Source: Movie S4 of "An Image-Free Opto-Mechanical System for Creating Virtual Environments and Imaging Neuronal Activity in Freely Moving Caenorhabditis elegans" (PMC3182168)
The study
The authors build a motorised stage that keeps a fluorescent target centred under a 63× objective, and record calcium in identified neurons of untethered worms.

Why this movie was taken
To record the premotor "command" interneuron AVB together with behaviour. A young adult crawls between a coverslip and agarose. It carries sra-11::YC3.60, a ratiometric calcium sensor (yellow/cyan emission ratio) expressed in AVB, AIA and AIY. Upper left: spotting camera (4×, infrared); the bright ring is reflectance from the 63× objective. Upper right: x-y track with position cursor, scale bar 300 µm. Lower left: calcium camera (63×). Lower right: AVB emission ratio (bar 20% ΔR/R) above velocity (µm/s), with a time cursor; axis about 0 to 59 s. Blue is forward, red reverse. The full traces and track are drawn from the first frame.

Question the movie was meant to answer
How, if at all, does AVB calcium relate to the direction of locomotion in a freely moving worm?

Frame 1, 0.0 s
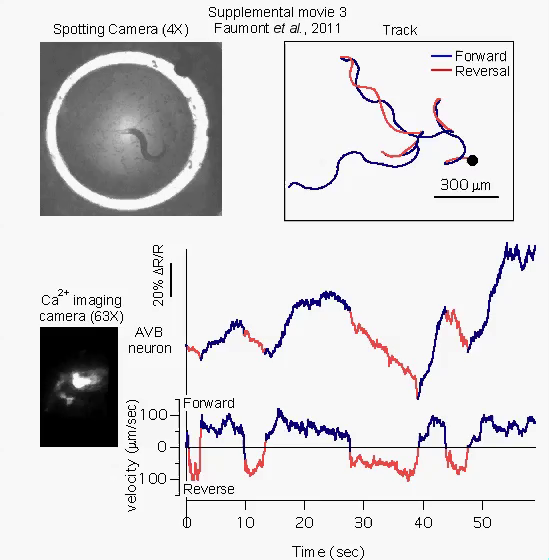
The worm's locomotor circuit is about to switch from crawling forward to backing up, with AVB calcium at an intermediate level. From other work, the AVB pair are premotor interneurons with cell bodies in the head and axons running down the ventral nerve cord, where gap junctions couple them to the B-type motor neurons that drive forward body waves. AVA, AVD and AVE drive the A-type motor neurons for reversal, and the two groups are thought to oppose each other. When calcium binds YC3.60, energy transfer from its cyan to its yellow fluorophore increases, so a rising ratio reports rising calcium, a slowed proxy for depolarisation.

The head stays near the centre of the ring because the stage follows the neuron, while the body holds the S-shaped bend of an undulating worm. At 63×, one intense soma, presumably AVB, lies beside dimmer labelled structures that could be its neurites or AIA and AIY. Velocity starts near +50 µm/s and plunges to about −100 within a second or so, as the AVB ratio begins a slight decline.

The test is whether calcium follows direction at each switch; this correlation alone cannot show that AVB causes the switch.

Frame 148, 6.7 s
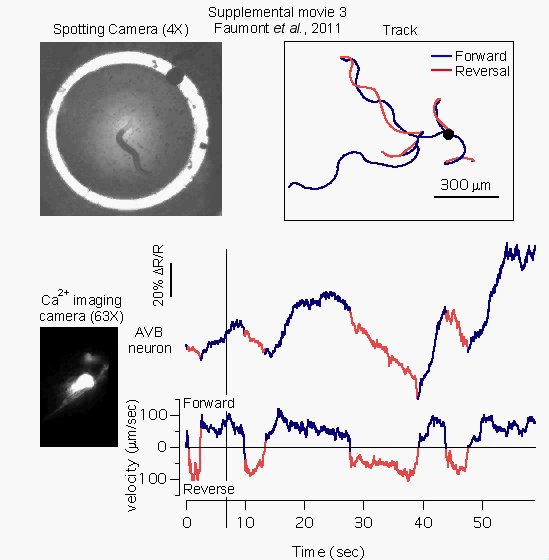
The worm completes a short reversal of about 2 s and resumes forward crawling, and AVB calcium changes slope with that switch. The AVB ratio drifts down by somewhat under 10% during backing. It bottoms out near 2.5 s, when velocity jumps from about −100 to above +50 µm/s, then climbs unevenly by roughly 14% by 6.7 s.

Direction flips in a fraction of a second while calcium takes seconds to build, so the ratio looks more like a running sum of recent drive than an on/off copy of direction. Slow calcium entry and clearance, plus sensor kinetics, probably contribute. A likely circuit reading is that reversal neurons hold AVB down while active, and AVB depolarises once released; those neurons are not recorded here.

The labelled cluster rotates markedly as the worm follows a curved forward path, consistent with the head reorienting. The ratio measurement should partly offset intensity changes caused by this movement.

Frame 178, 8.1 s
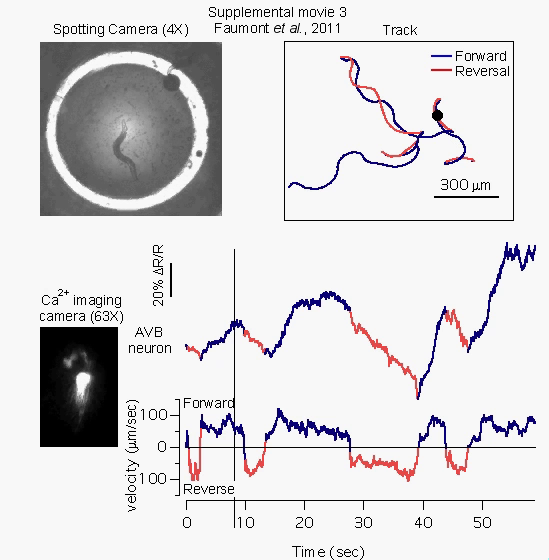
The worm keeps crawling forward, and AVB calcium finishes its climb and levels off, even though the animal is still about 1.5 s from its next reversal. The AVB ratio gains roughly another 5% and flattens near 8 s. Velocity peaks near +100 µm/s at about 7 s, then falls to about +60 µm/s.

AVB calcium therefore does not follow moment-to-moment speed here: it keeps rising and then holds while the worm slows. This fits a signal tied to the forward state and smoothed over seconds. The plateau could mean that calcium entry and clearance have come into balance, or that excitatory drive to AVB is already easing; the ratio cannot separate these.

The worm advances about 100 µm as its head swings along the curved path, and the labelled cells turn with it by about 50°. The dim arc ahead of the soma is probably neurites in the nerve ring, the head's main neuropil. Because this turning runs through the whole rise, movement cannot be excluded here, although the ratio flattens near 8 s while the cells are still turning at much the same pace.

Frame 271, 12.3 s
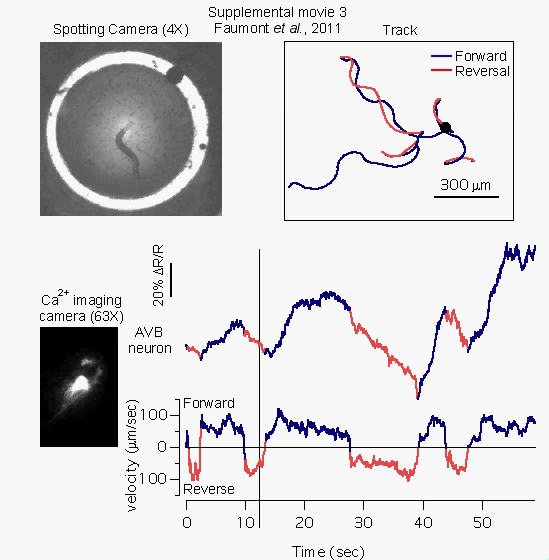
The worm's motor circuit switches from forward crawling to backing, and AVB calcium turns from plateau to decline with it. The plateau breaks at about 9.5 s, as velocity drops from about +60 µm/s through zero within half a second. Their order is too close to call. The ratio then falls about 12% by 12.3 s.

Backing peaks near −85 µm/s at 11 s and eases to about −50, yet calcium keeps falling, so AVB again tracks the direction state rather than speed. Probably reversal neurons suppress AVB, or its excitation is withdrawn, while calcium clears over seconds.

The worm retraces roughly 150 µm of its track, with the head swinging back along the curve, as expected if body waves now run tail to head. The labelled cells turn back as the ratio falls, so rotation and calcium reverse together; the better evidence against a movement effect is that the ratio starts falling while these cells have barely turned.

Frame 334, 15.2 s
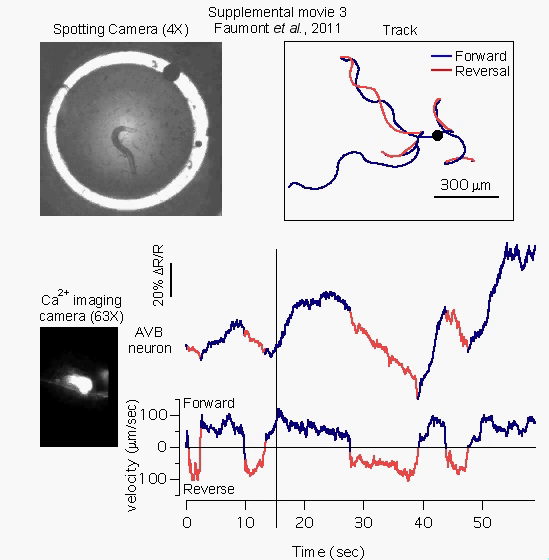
The worm's motor circuit returns to forward crawling, but AVB calcium follows only after a delay. Backing slows, then velocity crosses zero at about 13.3 s and climbs to roughly +80 µm/s by 15.2 s. The AVB ratio falls several percent more during the last of the backing, hovers near its low until about 14.3 s, then rises roughly 5%.

At the first return to forward crawling, calcium turned almost with velocity; here it trails by about 1 s. Visible somatic calcium therefore need not rise before forward movement starts, although sensor lag could hide an earlier depolarisation. Possibly reversal drive fades first and AVB excitation builds more gradually; the softer start in velocity fits this but does not prove it.

The worm turns away from its pre-reversal path, so the reversal has served to reorient it. The labelled cells rotate most quickly around the calcium upturn, so movement may blur its exact timing.

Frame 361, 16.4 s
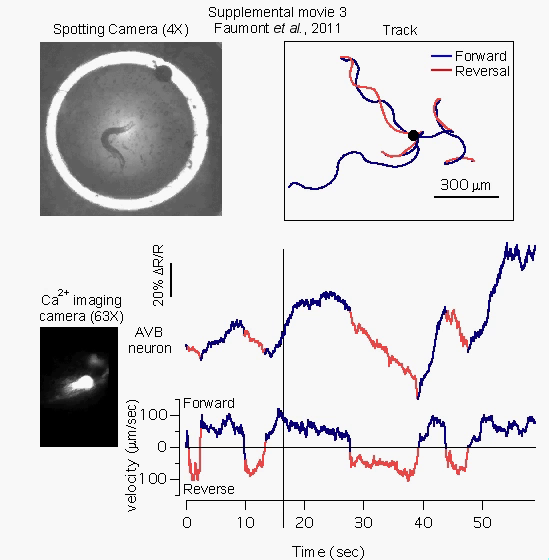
The AVB pair is now in a steep part of its calcium rise, while the worm's forward run has already passed its fastest point. Velocity peaks near +120 µm/s at about 15.5 s and eases to roughly +85 µm/s by 16.4 s, yet the AVB ratio gains about another 7%. Calcium therefore again follows the forward state rather than speed. It climbs at about 6% per second, nearly twice the average of the first forward run but no faster than that run's quickest second. AVB may be receiving stronger net excitation, or less residual inhibition from reversal neurons, but this stretch alone does not establish it.

The worm covers about 110 µm along a nearly straight path. Its deep body bend moves farther from the head, as expected when the B-type motor neurons carry bends from head to tail and the body pushes past a nearly fixed point on the agarose.

The labelled cells turn mainly after 15.6 s, when most of the rise occurs, so movement may steepen it. The ratio was already climbing while these cells still turned the other way, however, so rotation alone is an unlikely source of the rise.

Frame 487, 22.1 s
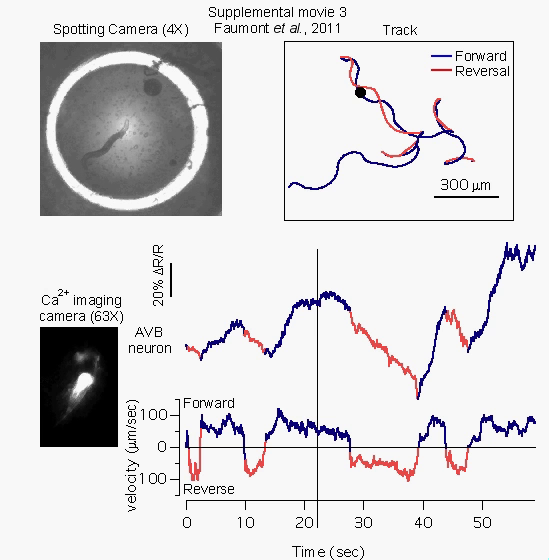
The forward run continues without interruption, and AVB calcium completes its steep rise and levels off, higher than in the first run. The AVB ratio gains about 18% by roughly 18.5 s, then stays within a few percent to 22.1 s, while velocity drifts from about +85 to +55 µm/s. This plateau is about 10% higher than the first one, though the worm crawls at a similar speed, which again argues against a simple speed code.

The first plateau came shortly before a reversal, but this one persists for over 3 s of sustained forward crawling, so levelling off need not mean that drive is failing. Probably calcium entry and clearance have nearly balanced; partial sensor saturation cannot be excluded from this interval alone.

The worm advances about 350 µm along a wavy path, and its deep bend gives way to shallower undulations. The labelled cells swing back and forth with the head while the ratio stays nearly flat, the best evidence so far that rotation contributes little.

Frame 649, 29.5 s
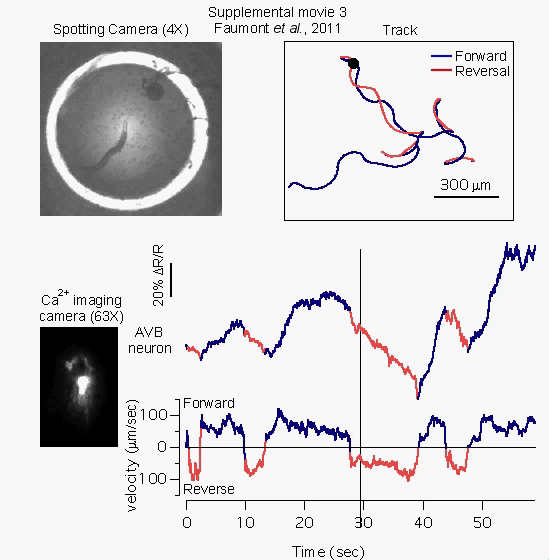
The worm's motor circuit has ended its long forward run and begun backing, but AVB calcium starts to fall before the direction changes. The AVB ratio first climbs another 6% or so from its plateau. It peaks near 24 s, then loses about 10% while forward velocity sags from roughly +55 to +40 µm/s. Velocity crosses zero near 27.6 s and reaches about −60 µm/s, and the ratio drops another 12% or so within roughly a second.

The two-step decline suggests that excitation of AVB wanes first and reversal neurons then inhibit it more strongly, though neither input is recorded. Calcium leading the switch fits a weakening forward state but cannot show that AVB triggers reversal. The head also swings during the early decline, so movement may contribute slightly.

After advancing about 230 µm, the worm backs up some 70 µm near its own path. The ratio's fall pauses as backing weakens to about −30 µm/s, possibly a brief easing of reversal drive.

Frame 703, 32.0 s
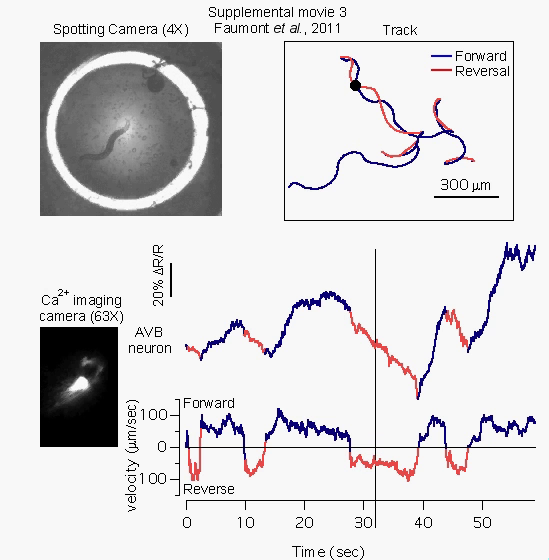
The worm's motor circuit holds steadily in reversal, and AVB calcium resumes its fall after the brief pause near 29 s. The AVB ratio loses about 10% by 32.0 s, while backing settles near −50 µm/s. That is about 4% per second, close to the rate during the second reversal, when the worm backed considerably faster. AVB calcium therefore again follows the reversal state rather than its speed. Sustained inhibition by reversal neurons, or continued loss of excitation, probably keeps calcium entry low while the cell clears what remains. The ratio is back near its level at the start of the movie, so much of the calcium gained during the long forward run has gone.

The worm backs up about 100 µm, weaving beside its outbound path and then meeting it, as its bent body draws the head backward. The labelled cells rotate mainly after 30.5 s, but the ratio is already falling while they barely turn, so head rotation is unlikely to cause the decline.

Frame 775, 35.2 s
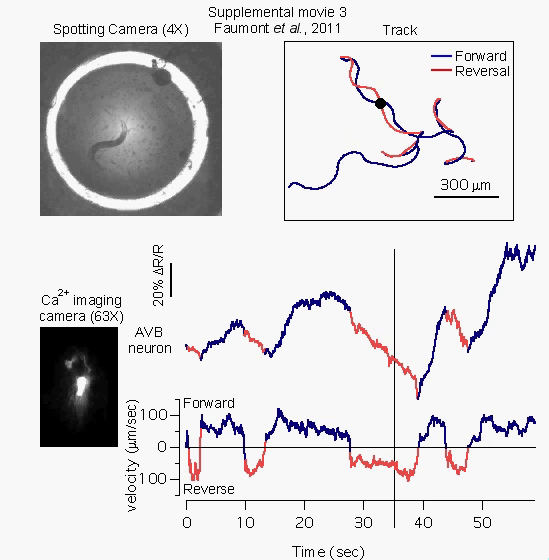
The worm's motor circuit stays in reversal, and AVB calcium loses about another 9% by 35.2 s, but unevenly. The AVB ratio slips only about 3% until 33.8 s, drops sharply by roughly 5% within half a second, with a brief undershoot, and then holds almost flat. Backing stays near −50 µm/s throughout, so neither the step nor the pauses follow a change in speed. The ratio has now reached about the lows from which calcium recovered around the first two returns to forward crawling, yet this time the animal keeps backing. A fixed low AVB calcium level is therefore unlikely to be what triggers the switch. More likely, reversal neurons remain active and keep AVB calcium entry low while the cell clears what remains.

The worm backs up about 150 µm, weaving away from its outbound path and crossing it again. A deeper bend appears near the tail, consistent with A-type motor neurons starting reversal waves there.

The step falls while the labelled cells are turning fastest, between about 33.3 and 34.2 s, so movement may account for part of this interval's loss. The steady decline before the cells turned back is easier to read as calcium.

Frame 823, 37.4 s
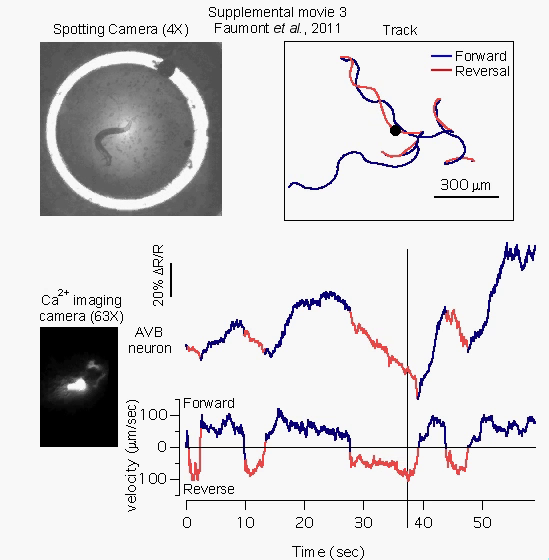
The worm's motor circuit intensifies its reversal, yet AVB calcium keeps draining at much the same pace. Backing accelerates from about −50 to nearly −100 µm/s, while the AVB ratio loses roughly 6% in 2.2 s, about 3% per second and no faster than during slower backing. Reversal neurons and A-type motor neurons are probably driving the body harder without suppressing AVB any further. Calcium entry into AVB may already be low, so that clearance and sensor kinetics shape the decline, or the drive that sets reversal speed may not act on AVB; the ratio cannot tell these apart.

The ratio now lies about 8% below the lows where calcium recovered earlier, and backing is strengthening, which further weakens the idea that a fixed low AVB level ends reversals.

The worm backs up about 150 µm, and the bend that appeared near its tail deepens and travels toward the head, as expected for a reversal wave. The labelled cells turn mainly after 36.3 s, but the ratio was already falling, so rotation alone cannot explain the loss.

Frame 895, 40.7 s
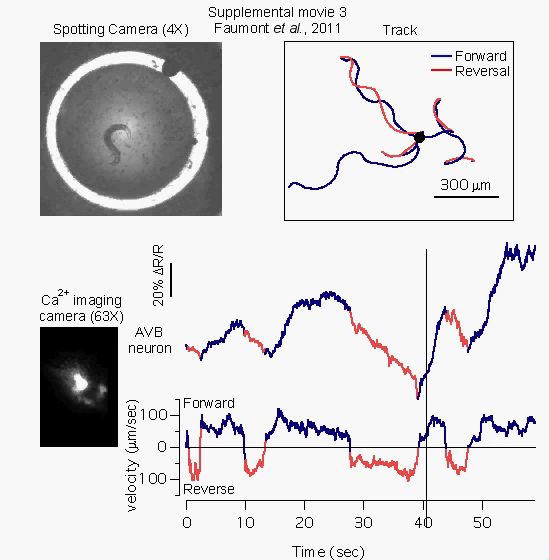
The worm's motor circuit ends its 11-12 s reversal and restarts forward crawling, and AVB calcium rebounds almost exactly at the switch. Backing weakens from about −100 µm/s, crosses zero near 39.2 s and becomes slow forward crawling at about +30 µm/s. The AVB ratio slips slowly at first, drops a further 12% or so in about half a second to its lowest value near 39.0 s, then regains roughly 15% by 40.7 s.

The plunge comes while backing is already collapsing, so AVB's loss of calcium does not scale with reversal speed. Nor had clearance and sensor kinetics put a firm limit on the slower decline before it, if the plunge is real. The fast rebound despite slow crawling again favours a forward-state signal over a speed code. Probably reversal neurons release AVB and excitation returns, but the abrupt minimum may include a measurement artefact.

The head curls into a deep bend and the worm starts along a new path, so the reversal again leads to reorientation. The labelled cells turn only slightly, about 10°, during the plunge, and keep turning the same way while the ratio falls and rises, so rotation alone is an unlikely cause.

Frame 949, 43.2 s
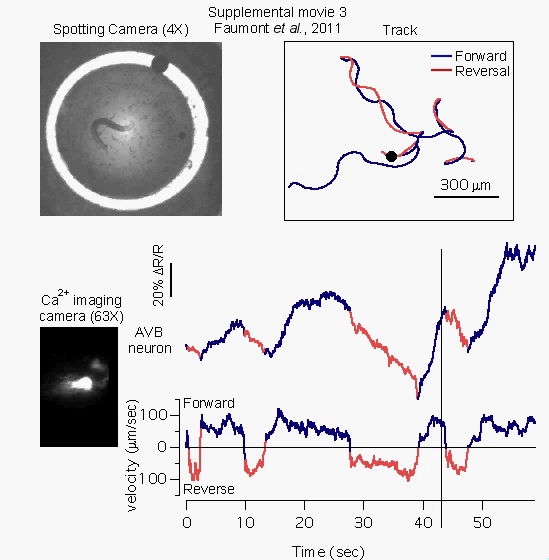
The forward state strengthens, and AVB calcium makes its steepest sustained climb so far. Velocity jumps from about +30 to +95 µm/s by roughly 41.7 s, and the AVB ratio then rises most sharply, gaining about 33% by 43.2 s. Here, unlike in earlier runs, faster crawling and a steeper rise go together, so drive to AVB may scale loosely with vigour. Even so, the ratio keeps climbing as velocity eases to about +75 µm/s, so it does not copy speed.

In these three forward runs, calcium climbs faster after each longer reversal. Prolonged inhibition might prime AVB for a rebound, but three cases cannot establish that.

The worm advances nearly 200 µm, and the curl behind its head gives way to a broad bend farther back, consistent with forward waves driven by B-type motor neurons. The labelled cells turn throughout the rise, so movement could contribute, although their turning continues at a similar pace as the ratio's climb slows after about 42.5 s.

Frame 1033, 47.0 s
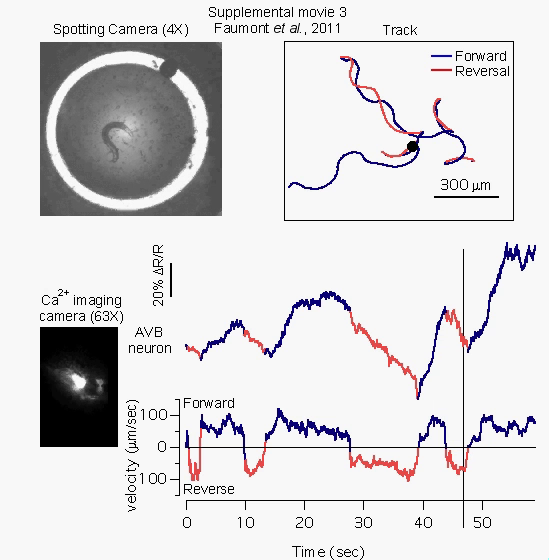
The worm's motor circuit abandons forward crawling for a new reversal, but AVB calcium begins a sustained fall only about a second later. The AVB ratio gains a final 5% or so, peaking near 43.6 s as velocity plunges toward zero. It dips by about 6% as backing begins, and mostly recovers by 45.1 s, just after backing has briefly weakened to about −15 to −25 µm/s. It then drops nearly 20% by 47.0 s as backing strengthens to about −80 µm/s and eases slightly.

Reversal drive probably starts hesitantly and suppresses AVB fully only once it is stronger, though delayed sensor response could contribute. The decline, near 10% per second, is about three times faster than in the later part of the long reversal, when the worm backed at least as fast. Reversal speed therefore does not set the rate. The first second of that reversal fell about as steeply from a similar ratio, so calcium may leave AVB quickest soon after forward excitation ends, while there is more to clear.

The worm backs up about 150 µm, and its deep bend moves closer to the head, consistent with a reversal wave. The labelled cells rotate throughout the steep fall, so movement may exaggerate its rate.

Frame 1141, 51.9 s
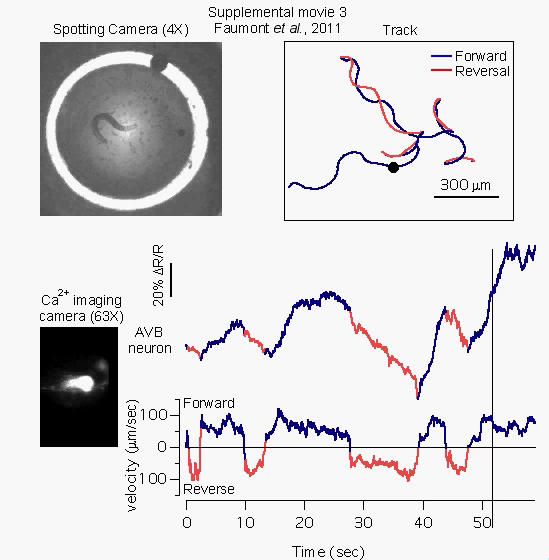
The worm's motor circuit returns to forward crawling, and AVB calcium recovers in two stages that loosely follow how vigorously the animal advances. Velocity crosses zero near 47.6 s, almost exactly when the AVB ratio reaches its minimum. While the worm creeps at about +25 µm/s, the ratio regains roughly 12%; velocity reaches about +90 µm/s near 50 s, and about half a second later calcium steepens, gaining nearly 20% in about a second. This repeats the previous run, so stronger forward drive probably also excites AVB more, though its recruitment could instead help speed the worm.

The preceding reversal lasted only about 4 s, yet the steepest second of this climb, near 17% per second, clearly exceeds the 11% after the similarly short second reversal and approaches the 19% after the long one. That weakens my suggestion that reversal length primes the rebound.

The worm advances about 200 µm on a curved path as its deep bend passes backward, consistent with B-type motor neuron drive. The labelled cells turn one way, then the other, while calcium keeps rising, so rotation alone is unlikely, though fast turning may exaggerate the steep phase.

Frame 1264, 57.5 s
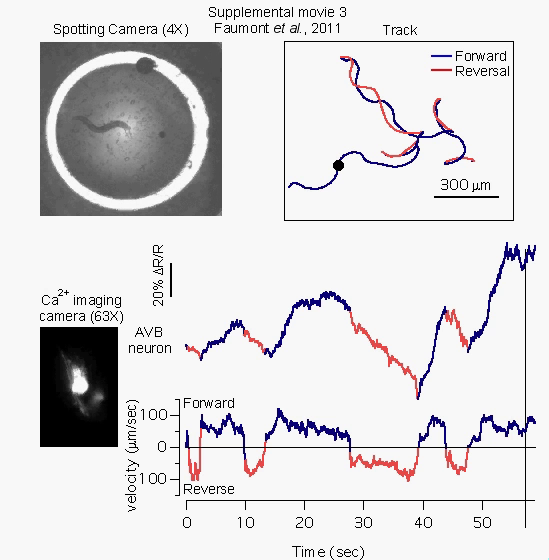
The worm settles into uninterrupted forward crawling, and AVB calcium reaches its highest level in the movie so far. The AVB ratio gains roughly 25% by about 54 s even as velocity slips from about +80 to +50 µm/s, which weakens my suggestion that AVB drive scales with vigour. The new plateau lies some 30% above the one near 20 s, at similar speed. These higher ratios show that sensor saturation did not set that earlier ceiling. AVB probably receives stronger or less opposed excitation now, though slow baseline drift could add to the difference.

The plateau fluctuates. Its largest dip, nearly 10%, follows a slowing from about +75 to +48 µm/s, bottoms near 56.7 s and begins to recover as the worm speeds up, so some link to vigour remains possible on the plateau. Forward crawling never stops, so a modest loss of AVB calcium need not bring reversal. The labelled cells rotate fastest after 54.7 s, so movement may cause some of this.

The worm advances about 300 µm, and its deep bend gives way to shallower undulations, consistent with B-type motor neurons sustaining regular forward waves.

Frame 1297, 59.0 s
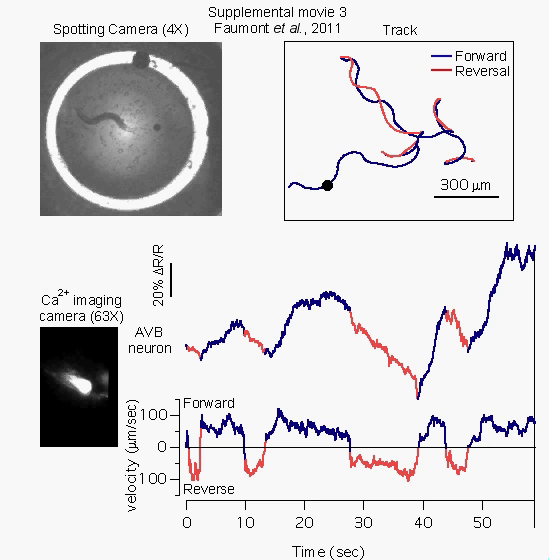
The forward state holds to the end of the recording, and AVB calcium stays on its high plateau. The rest of the recovery from the dip, roughly 7%, accompanies a speed increase from about +55 to +90 µm/s. A loose link between AVB drive and vigour therefore remains possible, but the ratio then sags a few percent while speed holds near +90 µm/s, and the labelled cells are rotating. The worm advances about 105 µm as its head swings into the next bend, consistent with B-type motor neurons sustaining forward waves.

Across the movie, AVB calcium generally rises or stays high during forward runs and falls during reversals. Its absolute level does not identify direction: early forward runs have lower ratios than the start of the long reversal. The ratio probably integrates forward drive and its withdrawal or inhibition over seconds. Because calcium sometimes leads and sometimes trails the switch, this one recording supports state-dependent AVB activity but cannot show that AVB causes the switches.

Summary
The locomotor circuit alternates between two opposed states. From other work, AVB is electrically coupled to the B-type motor neurons that drive forward waves, while AVA, AVD and AVE drive reversal through A-type motor neurons (PMC2694797, PMC10374624). The worm makes four reversals: about 0.5–2.5, 9.7–13.3, 27.6–39.2 and 43.8–47.6 s. Velocity flips within about a second, but AVB calcium changes over seconds. It climbs to plateaus near 8 and 20 s, peaks near 24 s, and falls about 60% (of ΔR/R) to its minimum near 39 s. It rebounds by over 50% to about 43.6 s, falls again with the last reversal, then rises from 47.6 s to its highest plateau after 54 s. Probably AVB is excited in the forward state and inhibited, or deprived of excitation, during reversal, with calcium handling and sensor kinetics smoothing the signal. Forward runs often leave on a new heading, so these switches also reorient the worm.

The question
AVB calcium rises or stays high during most forward crawling and falls during almost all of each reversal. Direction is carried better by whether calcium is rising or falling than by its level: the ratio changes on average by about +3.5% per second forward and −3.5% per second in reverse. During reversals the rate of fall hardly depends on speed; during forward runs faster crawling goes loosely with a steeper rise. The traces show this across the 13.3–24 s climb (15.2 s frame), the long reversal (32.0 s frame), the 39–43.6 s rebound (43.2 s frame) and the final high run (59.0 s frame). Absolute level does not specify direction, and calcium falls during forward crawling from 24 to 27.6 s.

The companion recording of AVA (Movie S3), in a different run, shows the opposite pattern: its ratio mostly rises during reversals and falls forward. That fits opposed command neurons and makes a general effect of backing on the ratio less likely.

The movie answers partly: the correlation is clear in this worm, but causation is not tested. It shows one animal, AVB's partners are not recorded alongside it, timing offsets vary, and head rotation may distort some fast changes, including a step near 34 s.

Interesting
1. AVB calcium falls about 10% between 24 and 27.6 s, before the long reversal. Forward drive may wane before the switch. Confidence is low to moderate, because other switches lack this lead and the plateau dip near 57 s brings no reversal. Test: image AVB and AVA together across many switches, then briefly silence AVB.

2. Runs starting at 39.2 and 47.6 s begin with slow creeping, and AVB calcium climbs steeply only around or after acceleration. AVB recruitment may strengthen the run, or motor activity may feed back: B-type motor neurons are reported to send movement signals to AVB through gap junctions that favour this direction (PMC10374624). Confidence is moderate for the pattern, low for the mechanism. Test: image AVB in *unc-7* or *unc-9* innexin mutants, with rescue of UNC-7 in AVB or UNC-9 in B motor neurons, which these junctions require (PMC2694797), and in immobilised worms.

3. The last plateau is some 30% above that near 20 s at similar speed. AVB excitability or arousal may have changed, or the baseline drifted. Confidence is low. Test: make longer recordings with a calcium-insensitive ratiometric control.

